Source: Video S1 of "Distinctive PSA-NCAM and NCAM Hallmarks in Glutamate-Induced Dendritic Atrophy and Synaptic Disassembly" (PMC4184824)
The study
The authors expose cultured rat hippocampal neurons (12–13 days in vitro) to 5 µM glutamate for 3 minutes, then follow dendrites, synaptic markers and the cell adhesion molecule NCAM, with its polysialylated form PSA-NCAM, over the following hours.

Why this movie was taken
It is the control recording of a control/glutamate pair. The caption opens with the general glutamate protocol but says this series shows control neurons; per the methods, controls received vehicle and the same washes. Neurons were loaded with CellTracker Green CMFDA, a dye that fills the cytoplasm and so shows cell shape (shown here in grey); it does not report a specific protein. Single optical sections through the neurite plane, confocal microscope, 60× oil objective, 1.7 digital zoom, 37°C and 5% CO2. One panel. Images every 5 min for 3 h, starting 2 h after treatment; the printed clock runs from 2 h to 5 h. No scale bar is visible in the first and last frames.

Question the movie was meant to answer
Do the length and shape of the labelled neurites change in a control neuron during the recording, and if so, how?

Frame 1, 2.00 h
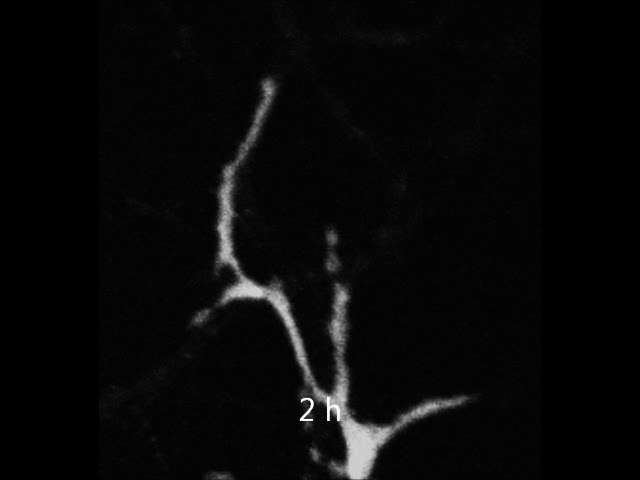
A hippocampal neuron at 12–13 days in vitro holds its branched arbor in shape with microtubule bundles in the shafts, actin beneath the membrane and at the tips, and adhesion molecules such as NCAM that anchor neurites to neighbours and substrate; polysialic acid on NCAM loosens that grip by blocking NCAM–NCAM binding (PMC5485474). In other work, excess glutamate opens NMDA receptors, and the calcium that enters can activate calpain, which cuts spectrin in cultured hippocampal neurons (PMC4669807), and make dendrites bead (PMC12502544) or retract. This neuron received only vehicle and washes, so it shows how much its neurites remodel without that insult.

Two hours after the sham treatment, the cell looks healthy. It holds CMFDA, which esterases make fluorescent and coupling to cellular thiols traps (PMC4577108), and the dye fills smooth shafts without a regular string of swellings. A thick, bright trunk, probably the soma's edge or a proximal dendrite, gives off a side neurite, stout along its middle before it tapers, and, through a short stem partly behind the clock, two others. One of these arches to a widened branch point, which sends out a long process, joined by a thin oblique neck, and a shorter, fading one. Their thickness and taper suggest dendrites, though no marker confirms it. The middle neurite ends in separate patches, more likely because it leaves the single optical section than because it has fragmented; later frames can test this.

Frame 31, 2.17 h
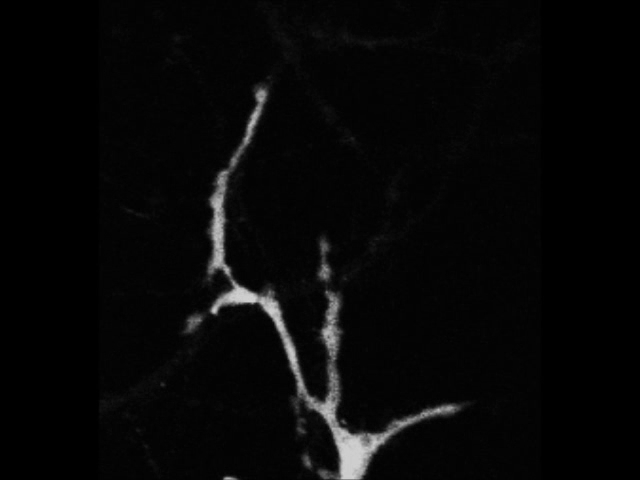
The neuron keeps the length of its arbor over these ten minutes, while its side neurite slims along the middle. The whole cell shifts together, as stage drift would produce, and the distances from trunk to branch point and from branch point to the long process's tip stay about the same, so no neurite measurably grows or retracts. Stable microtubules in the shafts and continued adhesion would explain this, though the dye shows neither.

The side neurite's middle stretch loses about a third of its dye signal while the other shafts hold theirs and its own outer part brightens slightly. A bolus of cytoplasm or membrane may be spreading outward along it, though a tilt against the optical section could also thin it.

The middle neurite's two distal patches are now joined by a faint strand, supporting the earlier view that it dips through the section rather than having broken apart. Its shaft shows a clearer local widening with tiny lateral projections. These could be filopodia or young spines, which actin can extend within minutes, but outlines are crisper throughout, so sharper focus may simply have revealed them. The short branch now ends in a small hook, separate from its outer patch; with the patch holding its place, a slight change in focal plane is likelier than retraction.

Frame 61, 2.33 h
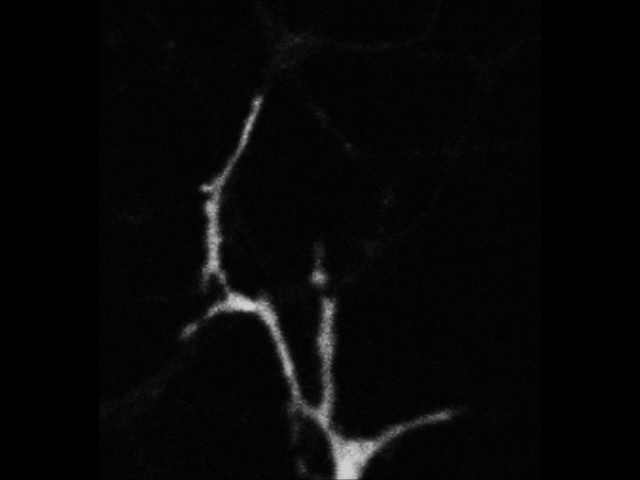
The neuron continues to hold its main arbor in place, while its side neurite goes on slimming. After allowing for another shared shift of the whole cell, the long process keeps its distance from branch point to tip and the side neurite keeps its reach, so there is no clear net growth or retraction. The side neurite's middle stretch, though, now carries only about a third of the dye signal it had at 2 h, while the long and middle shafts keep more than four fifths of theirs. General fading cannot explain that difference, so cytoplasm has probably left this stretch, unless the shaft has tilted partly out of the section.

The long process now bears a short, slightly knobbed side projection near the bend where it thins, on the side facing away from the middle neurite; before, only a blunt shoulder lay there. It could be a filopodium or spine pushed out by actin polymerization, which can happen within minutes, or an existing protrusion brought into the optical section. Its persistence would favour a real structure, but not prove that it has just grown.

The short branch is again joined to its outer patch, supporting the focal explanation for its earlier hook. The middle neurite's lateral projections and the long process's tip bulb are less distinct, but softer, dimmer focus makes real withdrawal uncertain.

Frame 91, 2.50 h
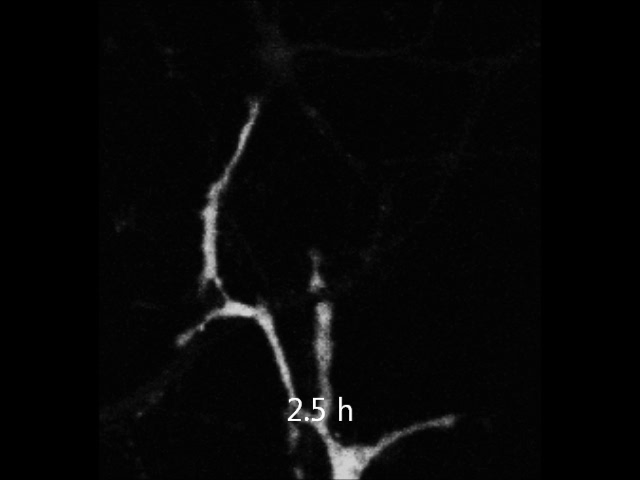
The neuron still keeps its main shafts in place, while change is confined to small surface protrusions. Once the whole cell's shared shift is discounted, the long process keeps roughly its distance from branch point to tip and the side neurite its reach, so neither shows clear net growth or retraction.

The long process no longer shows the knobbed projection at its bend, leaving only a low shoulder like the earlier one. Nearby outlines are crisp, so general blur does not explain the loss. A filopodium could have been withdrawn by actin disassembly and rearward flow, which fits ten minutes, but a protrusion tilting out of the optical section would look the same. Meanwhile the short branch displays a tiny bump along its thin stretch, with the same ambiguity.

The middle neurite's outer patch changes from round to triangular and remains separated from the shaft. With the patch still beyond the shaft's end and no beading elsewhere, a process crossing the section remains likelier than fragmentation.

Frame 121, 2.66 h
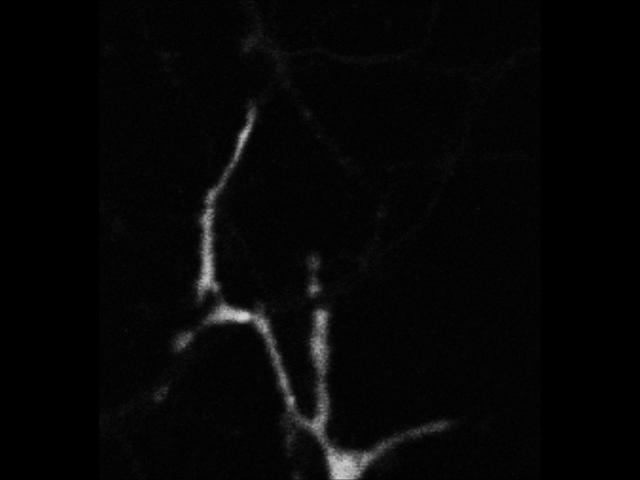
The neuron holds its arbor in place for another ten minutes: after the shared shift, the long process, middle shaft and side neurite keep about the same lengths. The long process keeps its bend and the middle shaft its single widening, so no string of varicosities develops of the kind glutamate can cause in other work.

Two compact bright spots now stand out inside the arching neurite, one in the bridge between the arch's apex and the branch point, the other low in the arch near the common stem. They could be clusters of dye-rich organelles or local thickenings of cytoplasm. Focus is softer in this image and such spots would blur rather than sharpen, so they are probably real contents, but whether they move needs later frames.

The other small changes fit a shift in optical section. The short branch loses its thin stretch and tiny bump, yet its outer patch holds its place while another patch farther along sharpens. The diffuse, dim structure beyond the long process's tip now resolves into slender crossing neurites. The bump's loss is therefore weak evidence for protrusion withdrawal. The small spur at the long process's base also looks stronger, but actin-driven growth cannot be distinguished from refocusing.

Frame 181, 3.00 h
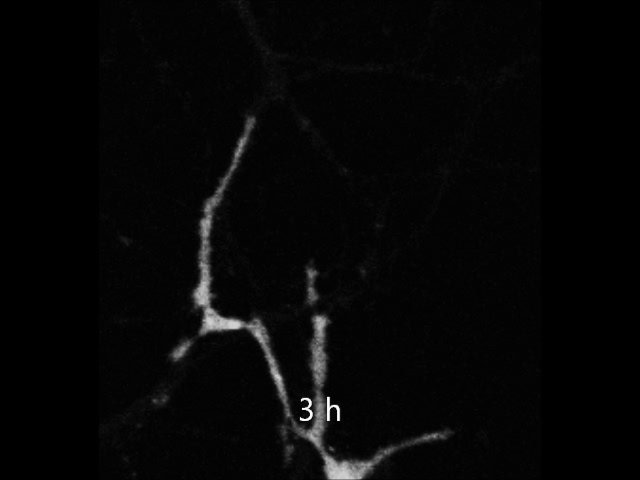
The neuron keeps its arbor in place through the first hour of recording, and the clearest change is at the branch point. Between 2.67 and 2.83 h the notch between the long process and the short branch fills with dye-bearing cytoplasm: the tapered outer end becomes a broad, triangular junction, and the long process attaches to its outer corner, more than a shaft's width from where the thin oblique neck used to join. The spur at that process's base now appears as a rounded shoulder. The old notch was empty in the crisp image at 2.5 h, and the new junction is well resolved and still there at 3 h, so blur does not explain it. Cytoplasm and membrane have probably been redistributed over a remodelled actin cortex, though a tilted junction cut at another depth could still look this way. A bright patch at the end of the middle shaft, by contrast, comes and goes within the same interval.

The middle neurite's two outer patches rejoin into a strand, weakening the case for fragmentation again. After the shared shift, the side neurite keeps its reach. The long process's tip sits only slightly closer to its bend, too little to separate retraction from a dim end leaving focus. No beading develops.

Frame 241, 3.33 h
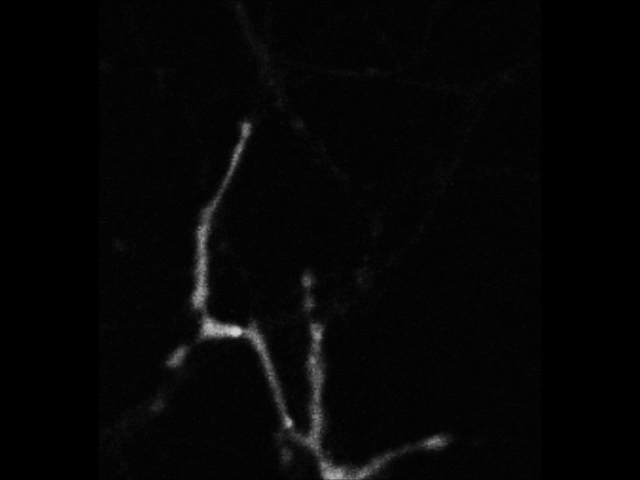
The neuron maintains its arbor while the side neurite develops a terminal swelling. Its tapered tip is rounder by 3.17 h, where its dye signal rises although the shafts elsewhere are fading, and it carries an elongated, brighter enlargement by 3.33 h, while its overall reach barely changes after the shared shift. Cytoplasm or organelles may be collecting there, or actin and membrane may be reorganizing in a growth-cone-like ending. The softer focus at 3.33 h means a tilted tip could also be entering the section; persistence would help distinguish these.

In the arching neurite, a compact bright spot disappears from the mid-shaft between 3.0 and 3.17 h as one appears near the common stem, and by 3.33 h it lies slightly closer to the stem. CMFDA-rich material carried along microtubules toward the stem could explain this, but with images ten minutes apart these may be two separate thickenings. The other packet, in the bridge, edges back toward the arch's apex by about half a shaft width.

The long process keeps nearly its bend-to-tip distance, so the slight shortening suspected earlier has not progressed. The middle neurite's distal strand looks more patchy, but without beading across the arbor.

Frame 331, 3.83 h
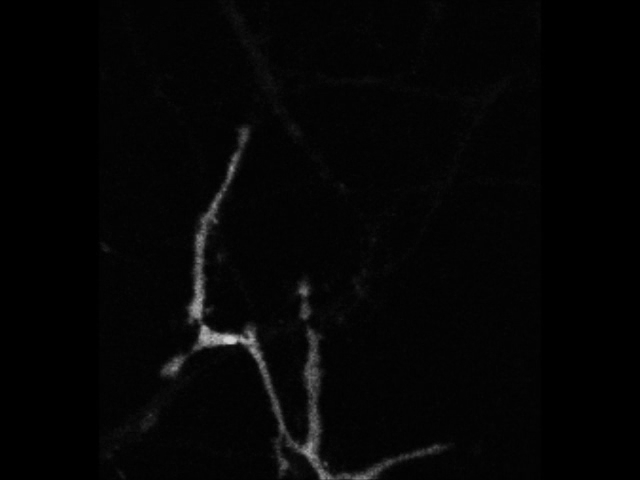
The neuron keeps its arbor in place for another half hour while the bright packet in the bridge shuttles back and forth. It jumps about one shaft width toward the branch point by 3.5 h, stays there at 3.67 h, then returns most of the way toward the arch's apex by 3.83 h, while the arch beside it holds still. Cargo pulled by opposing microtubule motors could reverse like this, though two packets alternately brightening are possible. The spot near the common stem is gone by 3.67 h, which leaves its transport uncertain.

The long process, middle shaft and side neurite hold their lengths. The side neurite's terminal swelling is still present at 3.5 h, then gives way by 3.67 h to a slim taper of nearly the same reach. Gathered cytoplasm may have dispersed, or a tilted tip may have passed through the section; a lasting growth cone is not supported.

Small protrusions become clearer on several neurites: at the long process's base, at the arch's apex as a knobbed hook, and at the bend. The one at the bend points toward the middle neurite, opposite to the projection seen at 2.33 h, so it is probably a different filopodium or spine rather than the same one returning. Below the common stem, a side branch with tiny projections is more clearly joined to the arching neurite.

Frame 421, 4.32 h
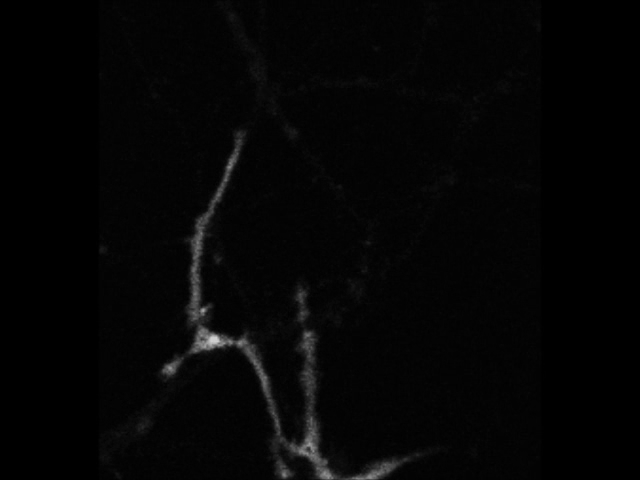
The neuron keeps its main shafts in place while material shifts inside them. After its earlier reversal, the bright packet in the bridge moves steadily toward the branch point, by more than a shaft width in half an hour and well beyond the cell's shared shift. Its stepwise, reversible movement is better evidence for relocating cytoplasm or organelles than the spot near the stem that vanished. Intermittent microtubule transport is possible, as is slow shape change in the bridge; CMFDA cannot identify the cargo.

The side neurite flares near the trunk at 4 h to about twice its usual width, and by 4.32 h the swelling has become a spindle whose outer edge lies about one neurite width farther along. The faint tip keeps nearly its former reach. Cytoplasm may be entering from the trunk as an outward-moving bolus; a tilted shaft could mimic part of this, but would not so easily shift the front outward.

Small protrusions change independently: the apex hook shrinks by 4.16 h, while the faint projection at the long process's base becomes a bright knob only at 4.32 h. Actin turnover in spines or filopodia fits, but focus remains an alternative. There is still no beading across the arbor.

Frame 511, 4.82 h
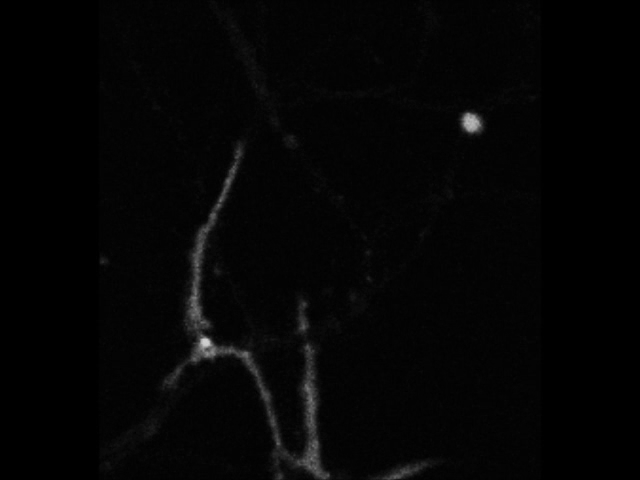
The neuron keeps its arbor fixed while material travels through two of its branches. The bright packet creeps toward the junction until about 4.7 h, then by 4.82 h has moved a further shaft width, to the neck where the long process begins. Passing from the bridge toward a daughter process, with a slow phase and then a quicker step, strengthens the case for cargo hauled intermittently along microtubules, perhaps a dye-rich organelle cluster. A local swelling shifting along the membrane is less likely but not excluded.

The side neurite's swelling meanwhile advances outward: its leading edge moves about three neurite widths toward the tip, and the tip keeps its reach. Drift hides the neurite's base but cannot move this front. Actin waves in young hippocampal neurons also widen the shaft as they travel outward (PMC4805541), but at 2–3 µm per minute (PMC5741660), probably several times faster than here, so slow flow of cytoplasm or organelles is at least as likely.

The long process keeps its bend-to-tip length. The knob at its base flattens into a shoulder, and the short branch's end dims, by remodelling or focus.

A round, bright body appears by 4.66 h among the faint crossing neurites and stays put relative to them. It has no visible link to this neuron, so it is probably a floating cell or fragment that settled, not beading.

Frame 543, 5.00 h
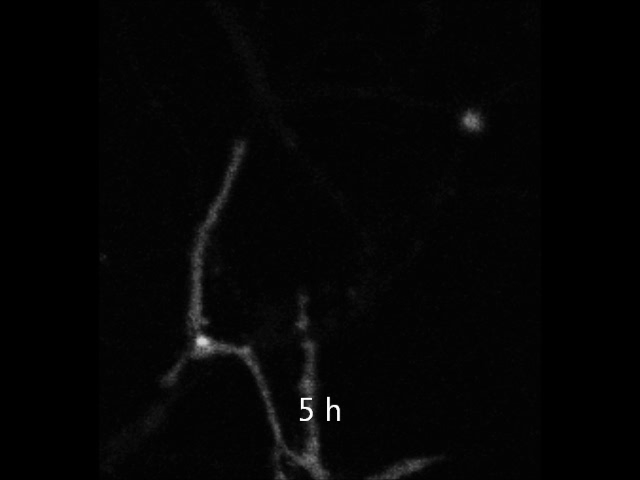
The neuron ends the three-hour recording with its arbor essentially as long as it began. The long process keeps its bend-to-tip length, and the middle shaft and the side neurite keep their reach. Stable shaft microtubules and lasting adhesion would explain this, although the dye reports only shape.

The bright packet now pauses at the neck of the long process, moving barely beyond the small shared shift. A stop at a junction fits intermittent transport, perhaps with the cargo held where microtubule tracks diverge, but it does not show that the packet has entered the long process. The side neurite's swelling edges a little farther out and now fills the outer half of the shaft, still short of the tip.

The long process's base looks slimmer and its shoulder smaller, while the middle shaft's widening stands out more. The faint crossing neurites and round body dim together, so a changed optical section probably explains much of this.

In this control neuron, then, visible change is limited to moving contents, one travelling swelling and local contour changes, many of them focus-ambiguous, without sustained retraction or arbor-wide beading.

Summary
Microtubule bundles, cortical actin and adhesion molecules, including NCAM, are known to stabilize dendrite-like shafts, while actin can remodel small protrusions within minutes. CMFDA shows only the resulting cell shape. From 2 to 5 h after sham treatment, this neuron keeps the same arching, middle and side neurites. Their reach changes little once the cell's shared drift is discounted, and no arbor-wide beading develops.

Local contours and contents do change. The side neurite slims along its middle by 2.33 h, carries a tip swelling from about 3.17 to 3.5 h, then flares near the trunk at 4 h; this last swelling travels outward for the next hour. Between 2.67 and 2.83 h the branch point becomes a broader triangular junction that the long process joins at its outer corner. A bright packet in the bridge shuttles back and forth until 3.83 h, then moves into the branch point and pauses near the long process's neck by 5 h. Small projections appear and fade at the arch's apex and the long process's bend and base. Some of these smaller changes probably reflect a shifting optical section.

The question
In this control neuron, neurite length stays essentially constant while shape changes modestly and locally. The long process keeps its length within about 5% throughout and ends about 2% from its starting value, and the short branch and side neurite hold nearly the same reach. For comparison, the dendrite that shortens most clearly in the paired glutamate recording loses about a third of its length over the same hours. The middle neurite's outer patches separate and rejoin without lasting fragmentation. The branch-point change between 2.5 and 3 h persists to 5 h.

The movie answers clearly for gross shortening of the long process, but only partly for fine shape and for tips that fade as the dye dims to roughly half or less. One neuron, observed from 2 h onward with a new image every ten minutes in this file, cannot establish the typical control response or glutamate's effect.

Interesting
1. Contents move in two branches. The bridge's packet goes toward the branch point by 3.5 h, back by 3.83 h, then on to the long process's neck; the side neurite's swelling advances about five neurite widths outward between 4 and 5 h. Organelles pulled by opposing motors could explain the reversals, and a bolus of cytoplasm or a slow actin-wave-like widening the swelling. I am fairly confident both move, but not of their identity. Mitochondrial or lysosomal labels, an actin reporter, imaging every second and mild microtubule disruption would test this.

2. The junction's attachment to the long process changes after 2.67 h while the surrounding arbor stays put. The notch was empty in a crisp image beforehand and stays filled through later focus changes, so real cortical or membrane remodelling is likelier than blur, with moderate confidence. Z-stacks with membrane and actin labels could separate remodelling from tilt.

3. Small projections vary at the apex, bend and long process's base. Those at the bend at 2.33 and 3.83 h point in opposite directions, so they are probably different structures. They could be filopodia or spines with rapid actin turnover. Confidence is low because of focus. Fast z-stacks with an actin reporter and a postsynaptic marker would show which are real and whether any bear synapses.

